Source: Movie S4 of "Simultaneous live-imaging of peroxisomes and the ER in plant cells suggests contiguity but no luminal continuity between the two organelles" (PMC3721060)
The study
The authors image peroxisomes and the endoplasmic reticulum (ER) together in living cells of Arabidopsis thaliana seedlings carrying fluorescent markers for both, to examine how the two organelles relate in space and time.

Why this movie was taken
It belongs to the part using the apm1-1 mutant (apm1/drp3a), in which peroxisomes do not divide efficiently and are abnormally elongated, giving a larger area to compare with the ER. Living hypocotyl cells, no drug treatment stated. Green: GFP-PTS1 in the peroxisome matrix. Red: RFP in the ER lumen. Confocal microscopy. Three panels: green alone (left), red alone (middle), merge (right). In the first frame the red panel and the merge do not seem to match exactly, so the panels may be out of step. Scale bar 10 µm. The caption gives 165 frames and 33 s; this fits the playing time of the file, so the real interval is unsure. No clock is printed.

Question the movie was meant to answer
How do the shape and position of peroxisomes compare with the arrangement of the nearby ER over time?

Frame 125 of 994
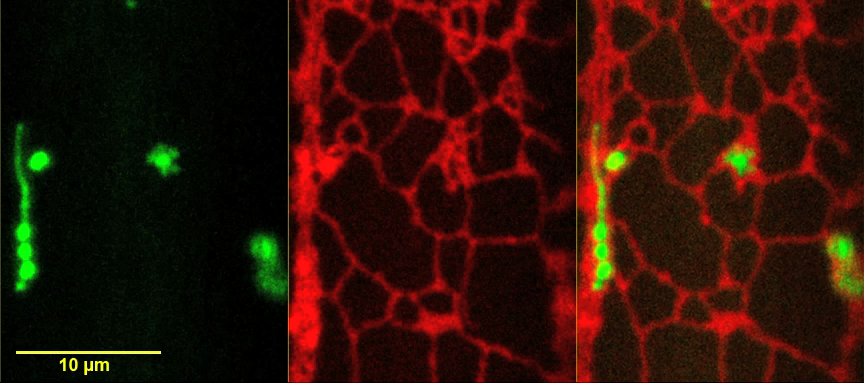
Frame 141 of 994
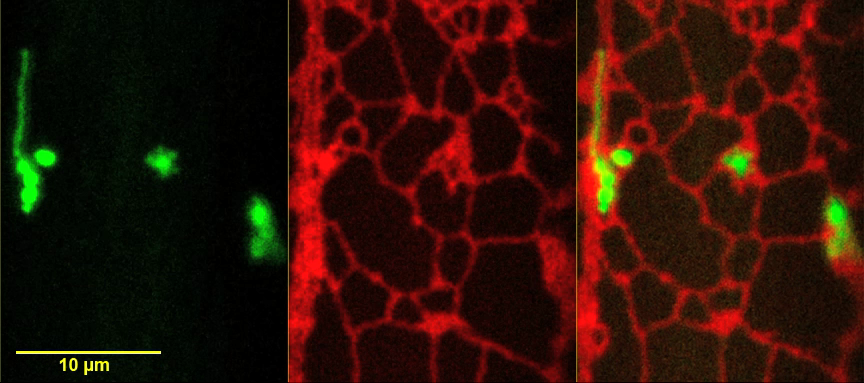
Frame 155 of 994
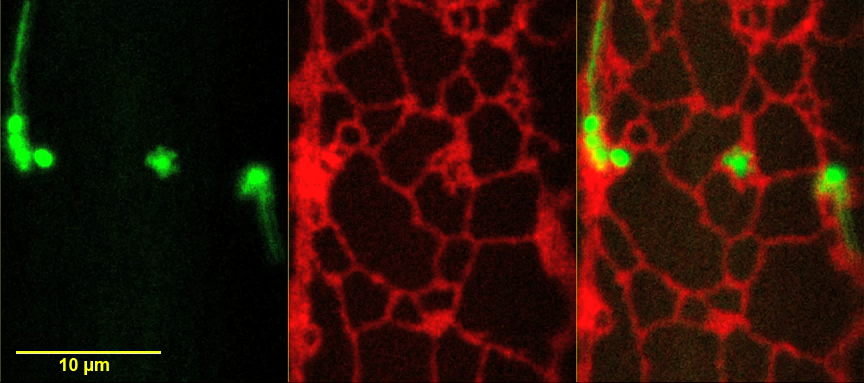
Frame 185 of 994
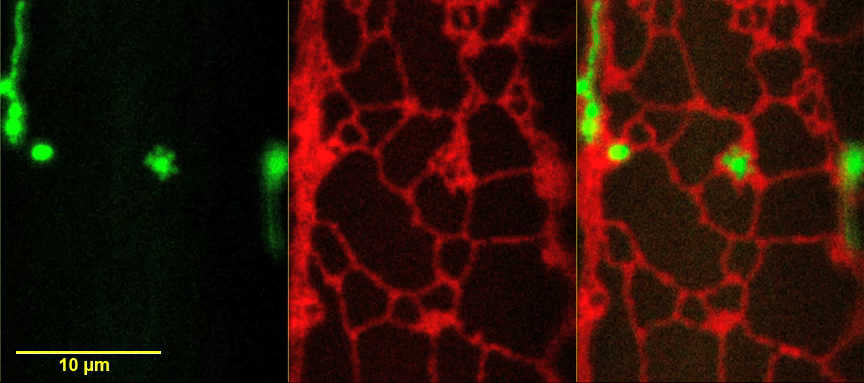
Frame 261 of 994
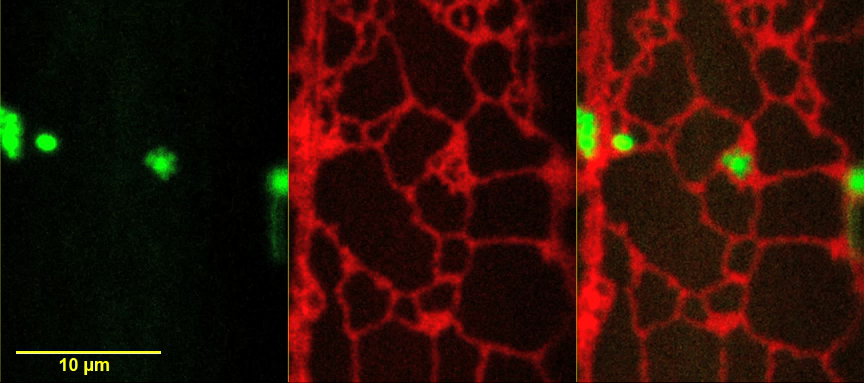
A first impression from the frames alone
Star-shaped lobed peroxisome may be a folded membrane store that pays out into a thread. Seen: the extension disappears by 113-125 and the body becomes a star with several knobs, which it keeps for most of the movie. When it stretches at 730-831 the knobs give way to a beaded arm and an opposite thread. By 983 the arm bead has gone while the thread is at its longest. Inference: knobs, beads and thread may be interchangeable forms of one undivided membrane, so apm1-1 peroxisomes could hold excess surface as lobes and release it under tension. The knobs could instead be several small peroxisomes bunched together.

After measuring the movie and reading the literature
A star-shaped peroxisome unfolds into beads and thread
In a plant mutant whose peroxisomes divide poorly, one star-shaped peroxisome (1 of 1 followed) with five steady knobs opened into a beaded arm and a thin thread while its total fluorescent content hardly changed, which suggests, but does not prove, one connected body changing shape.

In the apm1-1 mutant, which divides its peroxisomes poorly, the first reader saw a star-shaped peroxisome become a beaded arm and a thread. The deciding tests, a membrane marker, z-stacks and bleaching of a lobe, cannot be run on this file. What follows concerns one organelle.

The observation holds. Among about 67 different images, the star shows five knobs in 35 of 39 from 125 to 695, at steady angles with one side bare. Knobs appear slightly earlier than stated, at 81-95. From 711 the star opens. At 741 four small spots form a chain past the round body, and by 771 the chain is straight, more like a folded beaded tubule than bulges flattening. The thread reaches 6.25 um as the arm bead fades and follows an ER tubule.

Is it one organelle? The summed signal of body, arm and thread varies by 3% over the last 14 images, and the star gives a similar total. Thread signal fell in 6 of 7 steps in which it lengthened; the body gained in 5 of 7. Body and periphery move oppositely (r = -0.91), but more weakly in step changes (-0.41; Spearman -0.57), and body change is not significantly tied to thread length (p = 0.10). The arm's contents did not simply become the thread (r = 0.03), and about half of its last loss is unaccounted for. I infer a connected matrix, about 70%. A bunch of separate peroxisomes is not excluded. Focus is a real concern: the red network stays sharp, but the control peroxisome is noisy.

Is it a membrane store? A shape model gives similar areas for star and extended form. That is permissive only: the label is in the matrix, and the thread's thinning fits neither fixed volume nor fixed area. Tension and ER pulling are untested causes.

The full pattern repeats in 0 of 3 other mutant movies. In S5 an end knot shrinks as the tube tip advances, but total signal falls by a third. In S6 a tube crumples into a knot.

The paper shows this organelle in Fig. 4B and reports the cluster's 'unfolding and extension'. Undivided beaded peroxisomes and pulled protrusions are known. What remains new is the steady five-knob form and a signal budget, in one case: a modest new case of a known kind.

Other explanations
1. Several small peroxisomes bunched together, later strung out on the ER (about 20%). For: matrix labels cannot show membrane continuity; the legend calls them clusters; differently coloured tubes can intermingle without mixing (Fig. 3D); left-hand clusters look like strings of balls. Against: arm bead number changes both ways and a faint thread joins body and tip.
2. Focus change instead of transfer (about 10% overall, higher for 965-981). For: one plane; total falls about 5% at 965-981; the body gain uses extrapolated saturated pixels. Against: sum CV 3%; red network sharpness flat at 2.5-2.7. The other control is weak: an ovoid peroxisome is noisy (92k-138k) and its fit fails at 965-981.
3. True bulges of one body rather than a folded tubule: not separable at this resolution; the chain beside the body at 741 favours a tubule.
4. Knobs placed by holes in the perforated ER island: compatible with the main explanation; not measured.
5. Noise or display artefact: excluded for the star by steady knob angles.

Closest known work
Nearest: PMC3721060 (source, opened). Same organelle; reports the cluster's unfolding and extension on the ER. Left as new: five-knob stability, near-constant matrix signal, thread signal falling as it lengthens, in one organelle.
PMC4740372 (opened, passages): peroxules extend and retract with the ER; tubes bead as DRP3 binds. Differs: no star; here drp3a is mutant.
PMC4467191 (opened, passages): fission-deficient mammalian peroxisomes as interconnected beads on a string. Differs: mammalian, no star-to-thread change in passages read.
PMC5888202 (opened, passages): motor pulling lengthens peroxisome protrusions; model of sphere plus cylinder with lipid flow. Differs: mammalian, microtubules, membrane from lipid flow.
PMC13627768 (opened, passages): review of reversible mitochondrial pearling. Differs: organelle.
PMC4585081 (not opened, abstract opening): ER dynamics and plant mitochondrial shape.

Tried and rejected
A thresholded mask showed signal loss after 905 (about 100k to 75k) because it cut off the faint thread; path profiles replaced it. Arm-to-thread transfer: not found, r = 0.03. Conservation in S5: failed. Ovoid peroxisome as a brightness control: too noisy. Membrane model: depends on assumed bead shape, so not used as proof. Whole-organelle signal also fell about 10% between frame 1 and 651, so bleaching or slow focus drift is present.

